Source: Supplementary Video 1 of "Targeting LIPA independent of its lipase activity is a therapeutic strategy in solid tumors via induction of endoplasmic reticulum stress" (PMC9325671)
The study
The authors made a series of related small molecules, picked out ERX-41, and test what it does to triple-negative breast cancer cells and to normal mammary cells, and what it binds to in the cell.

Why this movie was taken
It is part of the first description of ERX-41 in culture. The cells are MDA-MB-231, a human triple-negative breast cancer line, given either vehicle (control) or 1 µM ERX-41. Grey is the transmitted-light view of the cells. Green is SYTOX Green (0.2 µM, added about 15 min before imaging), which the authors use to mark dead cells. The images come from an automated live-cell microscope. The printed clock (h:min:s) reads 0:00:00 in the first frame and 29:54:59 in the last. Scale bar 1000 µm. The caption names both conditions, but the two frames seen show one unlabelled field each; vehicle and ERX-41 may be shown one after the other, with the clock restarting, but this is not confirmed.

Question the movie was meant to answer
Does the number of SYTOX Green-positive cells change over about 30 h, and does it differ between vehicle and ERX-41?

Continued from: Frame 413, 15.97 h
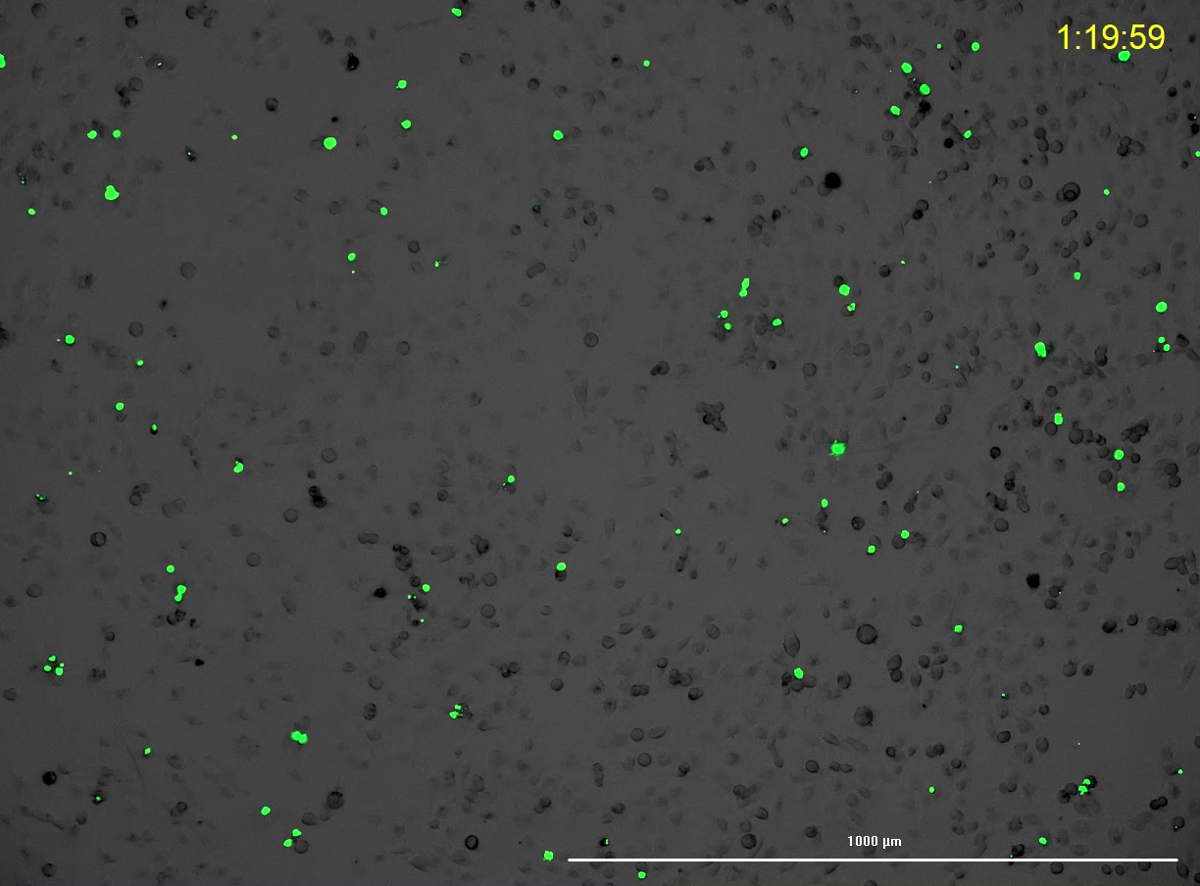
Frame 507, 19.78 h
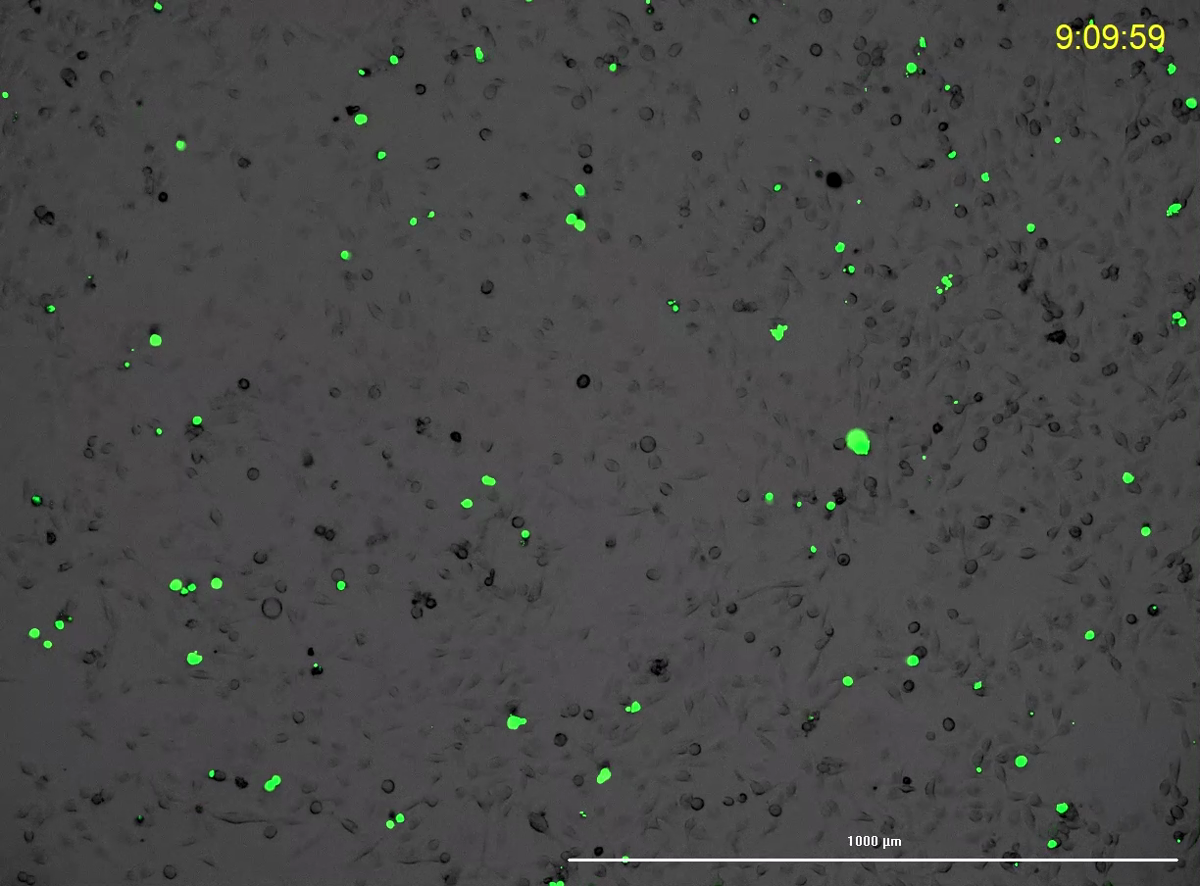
Nearly eight hours further into ERX-41 exposure, the cells are still polarising rather than losing membrane integrity in a wave. More of them become flat, tapering spindles by 9:09:59, especially in the denser region, so adhesion and the cytoskeleton still work in much of the population. SYTOX-positive bodies stay roughly level, as in the control at a similar time. Any endoplasmic reticulum stress has therefore not yet stopped spreading or caused widespread rupture, though cells could already be committed to dying.

Death continues singly. In the denser region, a dark, dye-negative clump shows a positive speck by 7:49:59 and several fragments by 9:09:59, probably a cell breaking up in place, although captured debris is possible.

The ragged body noted earlier swells mainly until 5:19:59, then stays about 40 µm across. Chromatin spilling from one nucleus remains possible, but that size also suggests a giant cell or several dead cells stuck together.

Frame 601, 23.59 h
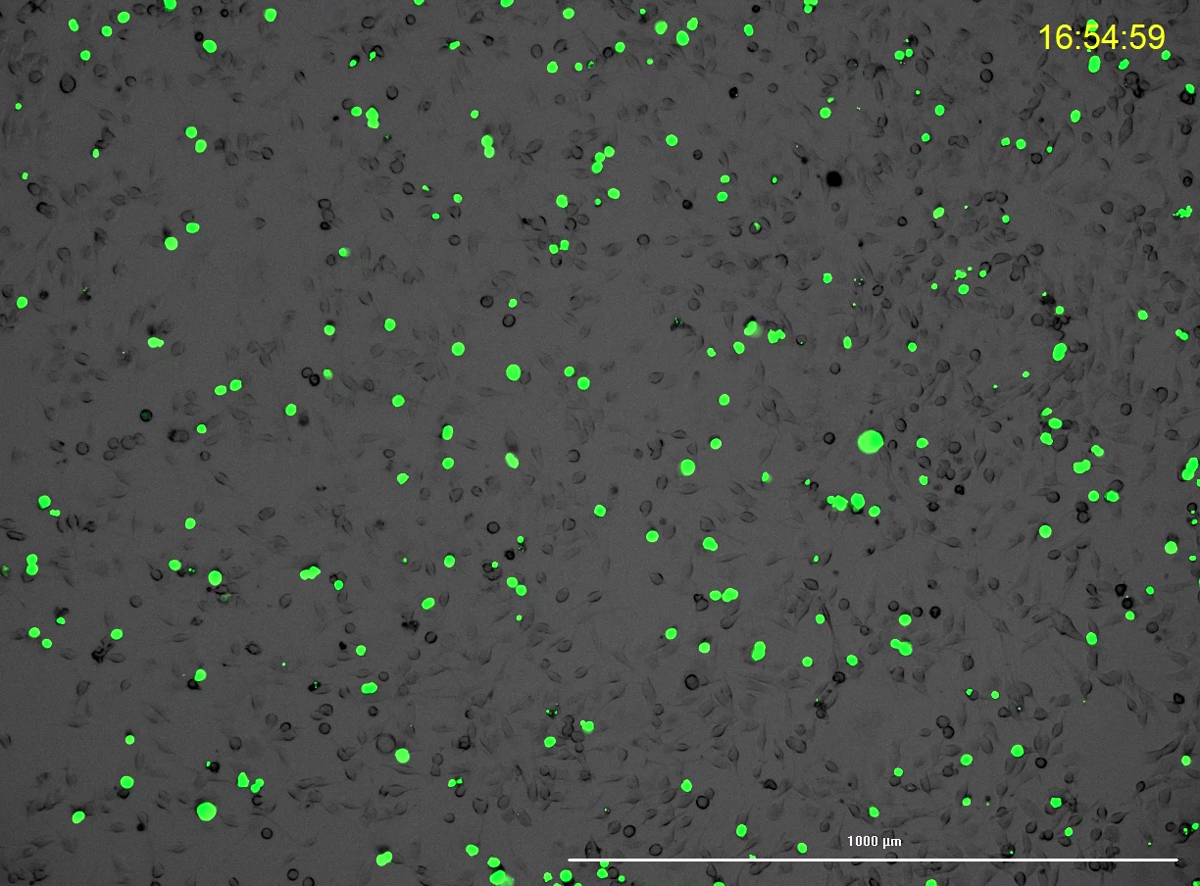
The ERX-41-treated culture now departs from the control: membrane failure is spreading, more than doubling the SYTOX-positive bodies over nearly eight hours, from about 95 to about 235. The rise starts gently at about 10-11 h on the clock, has taken the count to nearly twice the control's by 12 h, and steepens after about 13 h, still continuing at 16:54:59. The control's count drifted down at these times.

Deaths arise across the field, so each cell probably crosses its own threshold rather than passing damage to neighbours. Almost all the increase is in round, full-sized bodies that stay near where they appear for hours, which favours local death over drift. One appears by 11:39:59 at a previously dye-negative clump. This pattern suggests whole cells lysing, although apoptotic cells also rupture late.

The delay would fit unresolved endoplasmic reticulum stress, but SYTOX does not report that pathway. Most cells still exclude dye, and many remain flat or spindle-shaped, so the response is unsynchronised. Even so, compact, dark outlines are becoming commoner among the dye-negative cells.

The large ragged body becomes smooth and round, making a clump of separate dead cells less likely.

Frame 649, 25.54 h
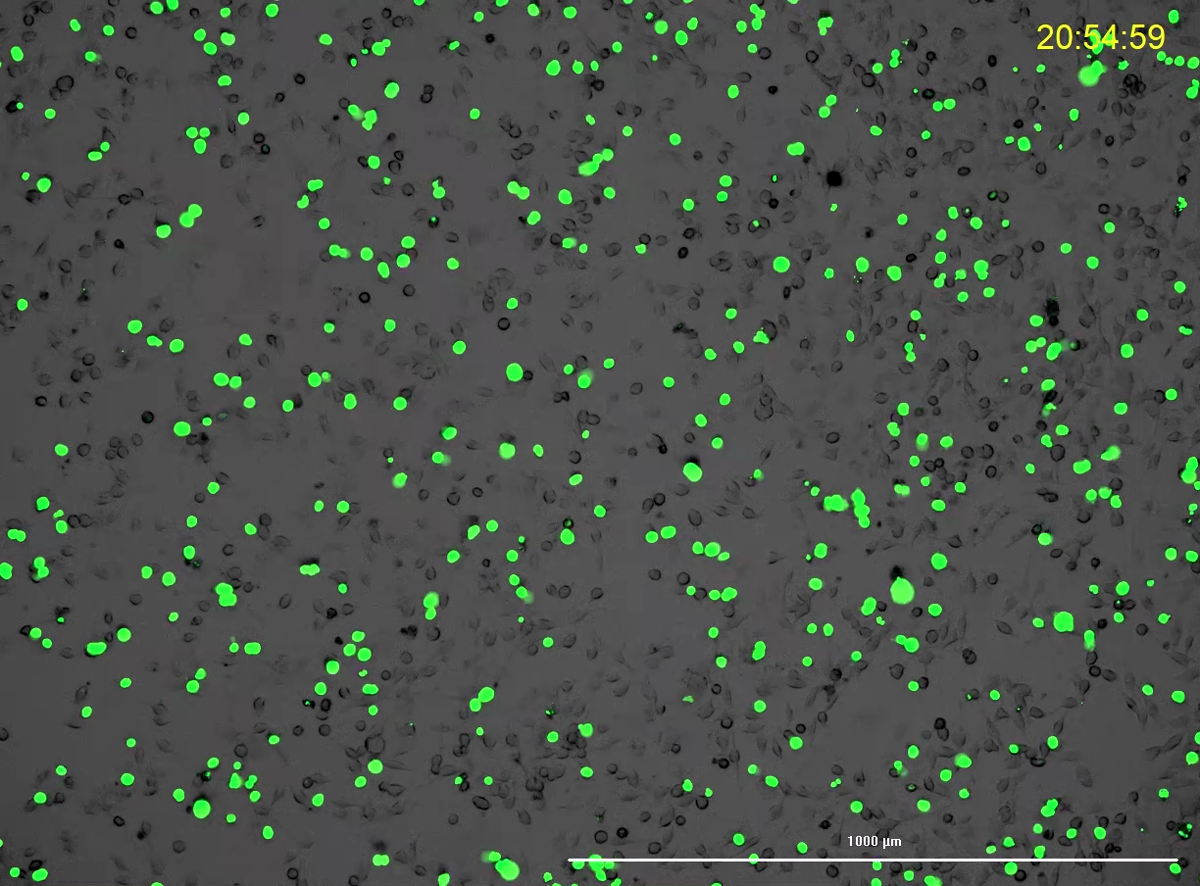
Under ERX-41, loss of membrane integrity has now become a sustained wave: SYTOX-positive bodies rise by well over half in four hours, faster than over the previous eight. The count climbs steadily rather than in one jump and across the whole field, so cells are still crossing the lethal threshold at different times. Dye-negative cells still appear to be the majority, about two thirds.

Local death explains this better than drift. Almost all newcomers are round, full-sized bodies, and most bodies stay put. In the denser region, several positive bodies appear by 20:54:59 within a loose group of rounded cells that excluded dye at 16:54:59. Probably unresolved endoplasmic reticulum stress exhausts each cell before its membrane fails, though SYTOX cannot show that.

The surviving cells are also changing shape. Tapering outlines persist but are fewer, and most dye-negative cells are now compact and dark. At the same clock time the control was at its most spread and spindle-shaped, so this contraction does separate the treated cells from it and may precede death.

The large positive body loses its hold after 18:54:59 and travels about 250 µm. The dark shape beside it is probably its own displaced transmitted-light image, as it floats above the attached layer.

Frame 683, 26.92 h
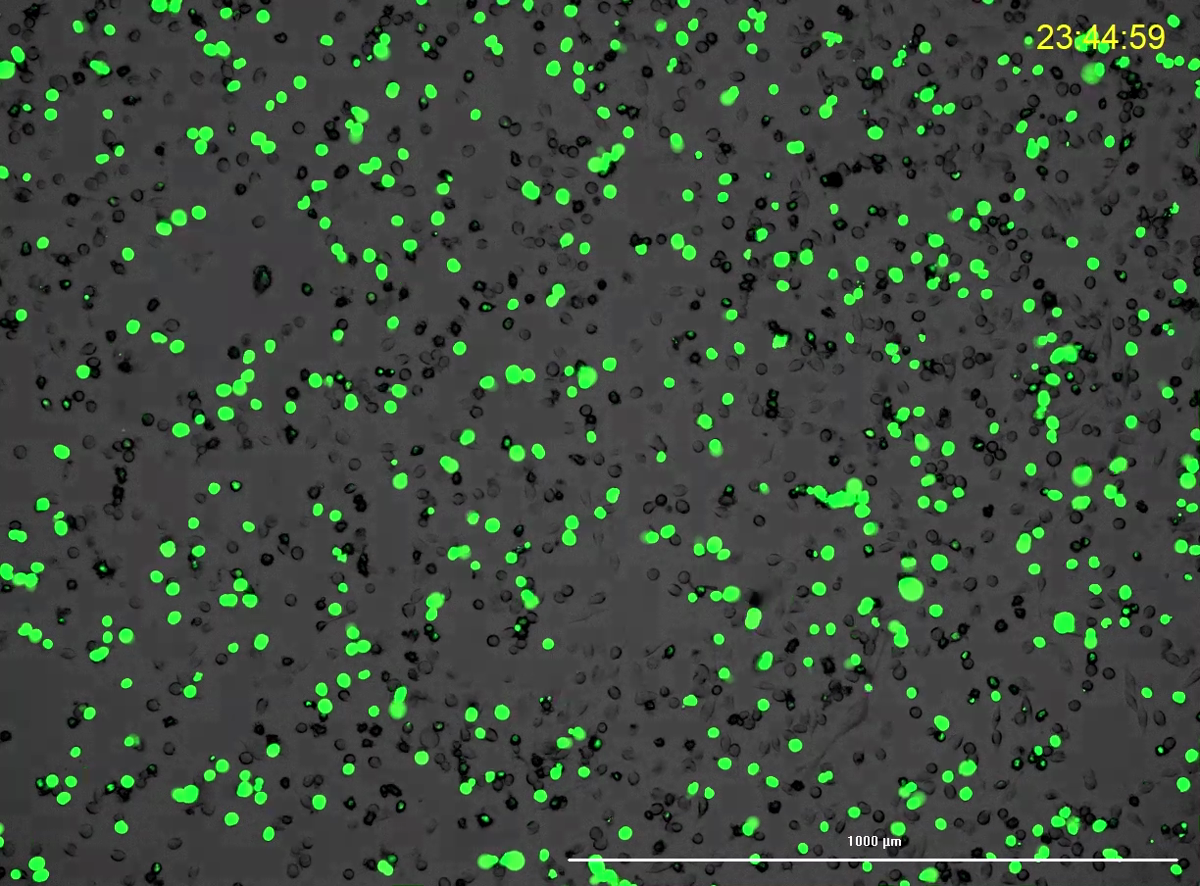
The ERX-41-treated cells enter a second phase: many contract into dark, compact bodies, and dozens of these gain a small SYTOX-positive speck. Large, fully positive bodies go on rising until about 22:10 and then stop increasing, while specks begin to rise by 22:40 and keep climbing to 23:44:59. The form of death has therefore switched, rather than one form simply being added to the other. In the denser region, a dark pair with little or no signal at 22:14:59 shows specks by 22:54:59 and still has not filled with signal 50 minutes later, so these specks arise in place rather than drifting in.

Such small signals could mean condensed or fragmented nuclei in shrunken, leaky cells, closer to apoptosis than the earlier whole-nucleus lysis; the full bodies keep their size, so focus is a poor explanation. The control rounded at almost the same clock time, and the transmitted light dimmed in both fields then, so a shared disturbance may drive the contraction, perhaps tipping drug-stressed cells over. The control had no comparable burst of specks. A few flat, tapering outlines persist, so some treated cells probably still adhere.

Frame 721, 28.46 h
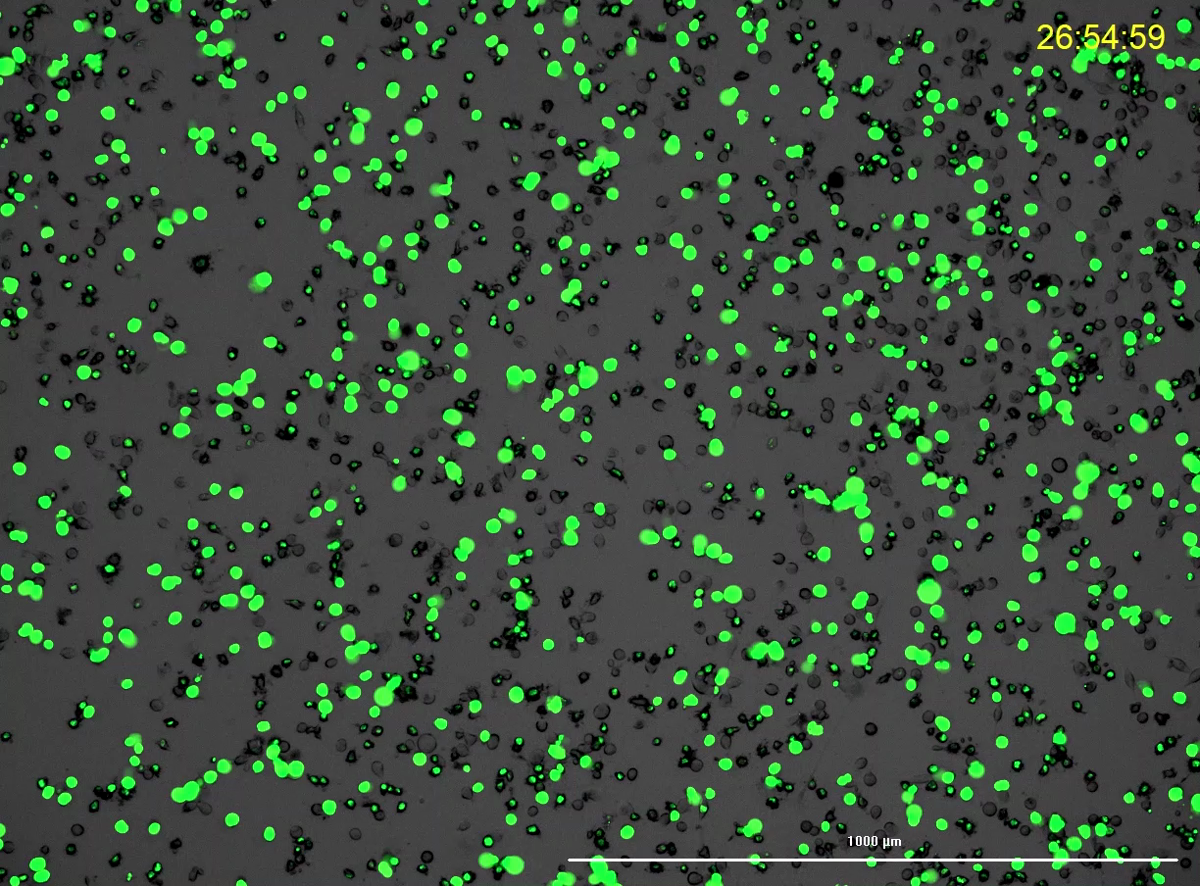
Under ERX-41, the second phase of death now spreads through most of the field. Over about three hours specks multiply in contracted cells, fastest between about 25:10 and 26:10, while large positive bodies stay nearly constant until 25:10 and then increase only modestly. One tight group in the denser region, nearly dye-negative at 23:44:59, carries several specks by 25:14:59 and keeps them, so dye is entering cells in place.

Most specks stay clearly smaller than the full bodies, though many enlarge a little. The full bodies keep their size alongside, which makes focus a weaker explanation. The cells that carry specks are dark and shrunken with ragged, knobbly rims that look like blebs. They are more probably late apoptotic cells with condensed nuclei and leaking membranes, whereas the full bodies suggest swelling and lysis. SYTOX cannot identify either pathway, although in inflammatory breast cancer cells ERX-41 does raise annexin V staining and caspase-3/7 activity (PMC13023744).

Few flat or tapering outlines remain, and the long ones near the scale bar disappear, so adhesion is largely failing. Some pale, rounded cells still exclude dye. The control rounded too but stayed mostly dye-negative, which strengthens the case that ERX-41 makes this contraction lethal.

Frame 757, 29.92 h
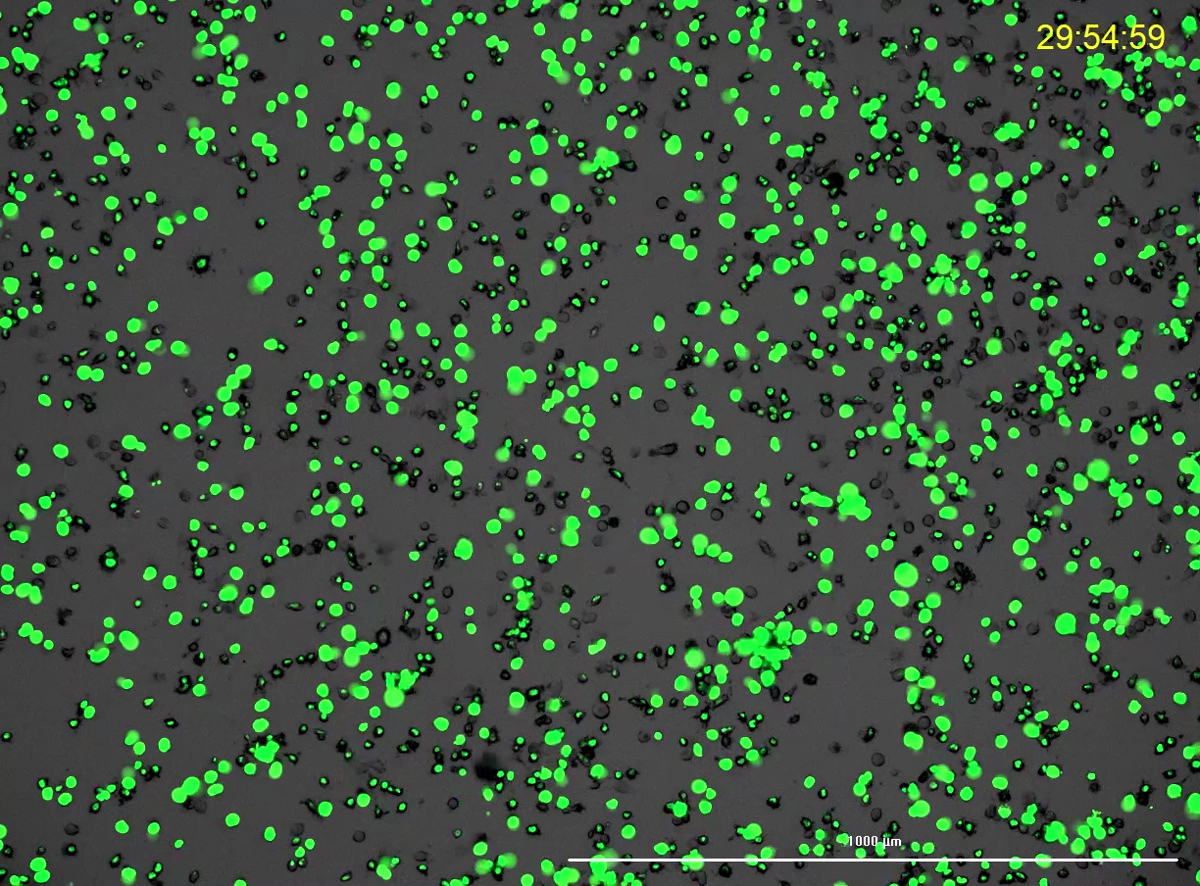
Under ERX-41, the culture nears complete loss of membrane integrity: by 29:54:59 roughly a thousand bodies carry SYTOX signal, as full bodies or small specks, against fewer than 200 dye-negative outlines. New signals now accrue slowly, as full bodies increase a little and many specks enlarge, so the last cells are failing one by one. Of the pale, rounded, dye-negative bodies that remain, some may be survivors, others perhaps empty remnants with little DNA left.

The dead cells also gather. From 28:24:59, two loose streams of positive bodies converge in the denser region, at about 3 µm per minute, and by 29:24:59 they form a clump about 100 µm across. Its members mostly look like bodies already positive nearby, so this is capture rather than a focal burst of death. Currents probably bring loosened corpses together, and DNA spilled from lysed cells may glue them.

The control ended with most cells dye-negative, so these fields support delayed killing by ERX-41. They do not show that LIPA or endoplasmic reticulum stress causes it.

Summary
MDA-MB-231 cells exclude SYTOX Green while the plasma membrane is sealed, so the signal marks membrane failure, a late step in dying. The first field, named as vehicle by its title card, attached, spread and became spindle-shaped by about 14-15 h on the printed clock. Most of its cells lost that form between about 22 and 26 h, yet nearly all still excluded dye at 29:54, and the field held about 40% more outlines than at the start, probably through division. Its deaths were single and scattered; positive bodies that faded or drifted away kept the count level or falling.

The ERX-41 field began similarly and was still polarising at 9:09. Positive bodies began to rise at about 10-11 h, more than doubled by 16:54 and increased by well over half again by 20:54, while dye-negative cells grew compact and dark. After about 22:10 full, round bodies stopped increasing for some three hours, and contracted cells gained small positive specks instead; by 29:54 most cells were positive. The delay suggests that damage builds up before membranes fail. Endoplasmic reticulum stress through LIPA comes from the study and was not seen here; in inflammatory breast cancer cells ERX-41 induces XBP1 splicing, an early sign of that stress, within 6 h (PMC13023744).

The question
The movie answers clearly for these two fields. Counting positive bodies, vehicle goes from about 70 at 0:00 to about 90 at 9:09 and back to about 70 at 29:54, roughly one for every twenty dye-negative cells. ERX-41 goes from about 90 at 0:00 and 95 at 9:09 to 235 at 16:54, 370 at 20:54 and about 1,000 at 29:54, when fewer than 200 dye-negative outlines remain. The fields diverge from about 10-11 h, clearly by 12 h.

As a general claim the answer is partial. There is one field per condition. Drift, clumping, fragmentation and fading of dead bodies distort counts, and fading means the control's cumulative deaths are underestimated, but none of this explains a rise so large across the whole field. The death pathway, target and selectivity are not tested here. In the companion videos, normal HMEC cells show at most a few dozen positive bodies with vehicle or ERX-41, and ERX-41 gives about 2,300 in wild-type SUM-159 cells but about 340 in the knockout line, close to its vehicle level. That supports selectivity and, if the knockout is of LIPA, the target.

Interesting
1. Dying cells took two forms in sequence: full, round positive bodies until about 22:10, then small specks in dark, shrunken cells with bleb-like rims while full bodies stayed near 370 until about 25:10. These could be lysis and late apoptosis, or stages of one process. I am confident of the two forms and of the switch, not of the pathways. Single-cell tracking with a nuclear marker, annexin V and a caspase reporter, with and without caspase inhibition, would separate them.

2. Both cultures rounded sharply from about 22 h, as the transmitted light dimmed in both, but only the ERX-41 cells then died widely. ERX-41 cells had already been contracting for hours while the control was at its most spread. A shared disturbance may kill drug-stressed cells. Confidence is high for the coincidence and low for the cause. Logging temperature and pH, staggering drug addition and imposing brief cooling would test it.

3. In the control, several dead bodies lost their signal over one to four hours with little net movement, often beside dye-negative cells. Neighbours may engulf or digest them; bleaching is the alternative. The fading is certain, the cause a guess. Labelling dead cells with a second, pH-sensitive dye, or varying the exposure, would distinguish them.

